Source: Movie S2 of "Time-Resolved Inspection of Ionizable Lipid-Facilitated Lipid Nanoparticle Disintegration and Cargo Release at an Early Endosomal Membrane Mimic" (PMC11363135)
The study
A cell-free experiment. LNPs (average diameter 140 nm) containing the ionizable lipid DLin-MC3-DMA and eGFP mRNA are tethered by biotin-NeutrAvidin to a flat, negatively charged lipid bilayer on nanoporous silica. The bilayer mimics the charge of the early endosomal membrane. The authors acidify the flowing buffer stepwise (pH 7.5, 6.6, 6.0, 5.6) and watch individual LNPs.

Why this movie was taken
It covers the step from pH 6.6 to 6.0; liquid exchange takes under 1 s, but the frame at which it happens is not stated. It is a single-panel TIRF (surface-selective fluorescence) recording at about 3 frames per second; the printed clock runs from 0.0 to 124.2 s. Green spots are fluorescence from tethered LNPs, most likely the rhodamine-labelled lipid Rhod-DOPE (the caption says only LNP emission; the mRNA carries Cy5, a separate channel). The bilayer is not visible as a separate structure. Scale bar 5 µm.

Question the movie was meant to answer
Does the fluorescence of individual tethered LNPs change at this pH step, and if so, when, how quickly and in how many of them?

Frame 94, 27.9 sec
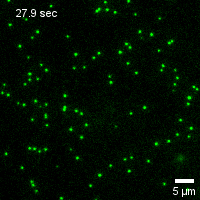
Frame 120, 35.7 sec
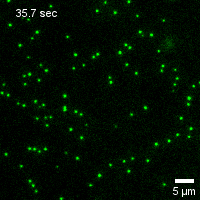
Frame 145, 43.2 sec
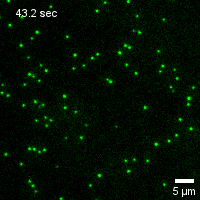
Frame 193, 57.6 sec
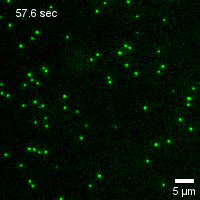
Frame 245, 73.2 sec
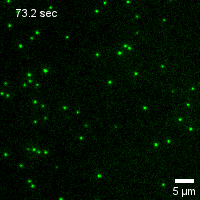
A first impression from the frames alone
Particles stop wandering before lipid release, as if acid arrest were a separate, earlier step. Seen: nearly a fifth of the particles wander 1-3 µm early. Between about 30 and 65 s they become fixed one by one; some then release lipid 10-45 s later and others never do. The tether, bilayer and particle count near them need not change for this. Known: MC3 gains charge across this pH range, and related work reports lower particle mobility as pH falls. Inference: charged particles first grip anionic lipid over a broad contact (many-lipid binding or partial wrapping), and a second, slower barrier then controls lipid mixing. Arrest would be a single-particle readout of MC3 charging that needs no pH dye.

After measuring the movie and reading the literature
Acid pins drug nanoparticles before many burst
When the buffer is made more acidic, the fat-based mRNA particles that had been wandering on an artificial membrane stop one at a time; of 18 clearly tracked wanderers, 9 sat still for about 6 to 49 seconds before spilling their lipid, 4 stayed still and intact to the end, and 5 vanished within about 5 seconds of their last movement.

A tethered lipid nanoparticle hangs on the model endosomal membrane by biotin links, and some wander. Does acid stop the wandering, and before the particle spills its lipid?

The stopping is real. Of 94 particles, 25 wandered at the start. In these, 75-86% moved more than 0.12 µm in 6 s until 36 s, then almost none by 72 s. They stopped at different moments, mostly 27-64 s, visibly in raw crops.

The order holds for many, not all. Of 18 clearly tracked wanderers, 9 paused 6-49 s before release, 4 stayed unreleased, and 5 were lost within about 5 s of their last movement. Pausing also happens at pH 6.6, so I ran that null: pauses of at least 20 s preceded 7 of 14 releases, against about 10 of 77 particles cut at a matched delay in the pH 6.6 movie (p=0.004). Arrest was not absolute: 2 of 13 moved again.

The two usable controls agree. In the 7.5 to 6.6 movie mobility did not fall over 288 s; in the 6.0 to 5.6 movie nothing wandered. At the same delay 8 of 8 were quiet here versus 3 of 18 at pH 6.6. A similar drift jump, probably the liquid exchange, occurs in both. Time, light or flow alone therefore do not explain it, but each condition is a single run.

The likely cause is charge on the ionizable lipid multiplying contacts with the anionic bilayer. Nothing here measures charge or contact. Membrane stiffening by lipid already released is a live rival: arrests did not follow nearby releases, but a field-wide effect is open. Against two barriers in series, fixed and mobile particles were lost in similar proportions (38/69, 17/25) and at the same median time: gripping early gives no head start.

The source paper plots lower nanoparticle diffusion in acid and credits electrostatic attraction (Fig. 3), though it places the drop at pH 6.6, unlike Movie S1. I also viewed Figs 1, 2, 4, the abstract graphic and Figs S5 and S7. The nearest paper, PMC12673520, reports an 88% fall in median diffusion from pH 6.5 to 6.0 with fusion onset. Influenza arrest before hemifusion was timed in 2013.

So the mobility loss and its proposed cause are known, and the two-step form is known from viruses. What I did not find in print is the order and delay for single nanoparticles. Repeats, and a switch back to neutral pH during the pause, would test whether arrest is a step on the path.

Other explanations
1. Global stiffening or crowding of the bilayer by lipid from already released LNPs (about 30%, may add to the main cause). For: releases start at 20-28 s, arrests at 27-64 s, and 14 of 52 releases precede the median clean arrest; the paper warns that bilayer diffusivity may change. Against: no local coupling (2 of 13 arrests follow a release within 6 µm and 4 s; 1.7 expected, p=0.55). A field-wide effect is not excluded.
2. Ordinary pausing on bilayer defects, as at pH 6.6 (about 3% as the sole cause). For: long pauses exist there. Against: the mobile fraction never falls there, and pre-release pauses here are longer.
3. Tracking or drift artefact (<2%). Against: raw crops show it, fixed particles act as null. Some crowded particles are ambiguous and were left out (5, 6, 39, 44, 58, 62, 95).
4. Selective loss of mobile particles (<2%). Against: the same individuals stop and stay; 8 of 25 survive to the end.
5. Flow change (about 3%). Against: arrests are spread over tens of seconds; S1 has a similar drift jump without arrest.

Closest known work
Nearest: PMC12673520 (opened, passages on mobility and the Fig. 4 section through the conclusions). Same group, assay and step: median D of tethered, non-fusing LNPs falls moderately from pH 7.4 to 6.5, then by 88% at 6.0, coinciding with fusion onset and attributed to MC3 ionisation. That already covers the acid-specific loss of mobility. Differs: population medians; no arrest-to-release order per particle in the passages read.
PMC3578201 (opened, passages): influenza virions arrest after the pH drop, irreversibly and 'invariably preceding hemifusion', with both lags measured and pre-arrested virions hemifusing with similar kinetics. Same logic; differs in being protein-driven, flow-driven and obligatory.
PMC9798854 (opened, keyword passages): MC3-LNP binding to an anionic bilayer versus pH; no arrest in those passages.
PMC8517973 (abstract only): mobility of tethered vesicles.
Left as new: only the per-particle order and delays for LNPs.

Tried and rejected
Local trigger by neighbour release: none found (p=0.55). Already-fixed particles as faster or more frequent fusers: no. Arrest time predicting release time: rho=0.63, p=0.07 in 9 particles, and biased because release must follow arrest. Frame-to-frame jitter of fixed particles: no clear change, 24-34 nm. 'Irreversible' arrest: dropped, since 2 of 13 moved again and last-movement timing builds in permanence. Brief shifts of isolated 'fixed' particles at 24-30 s (30% vs 6-12% before): seen, not tested against non-uniform drift. Early linking breaks made false losses (id37), repaired with a looser tracker.

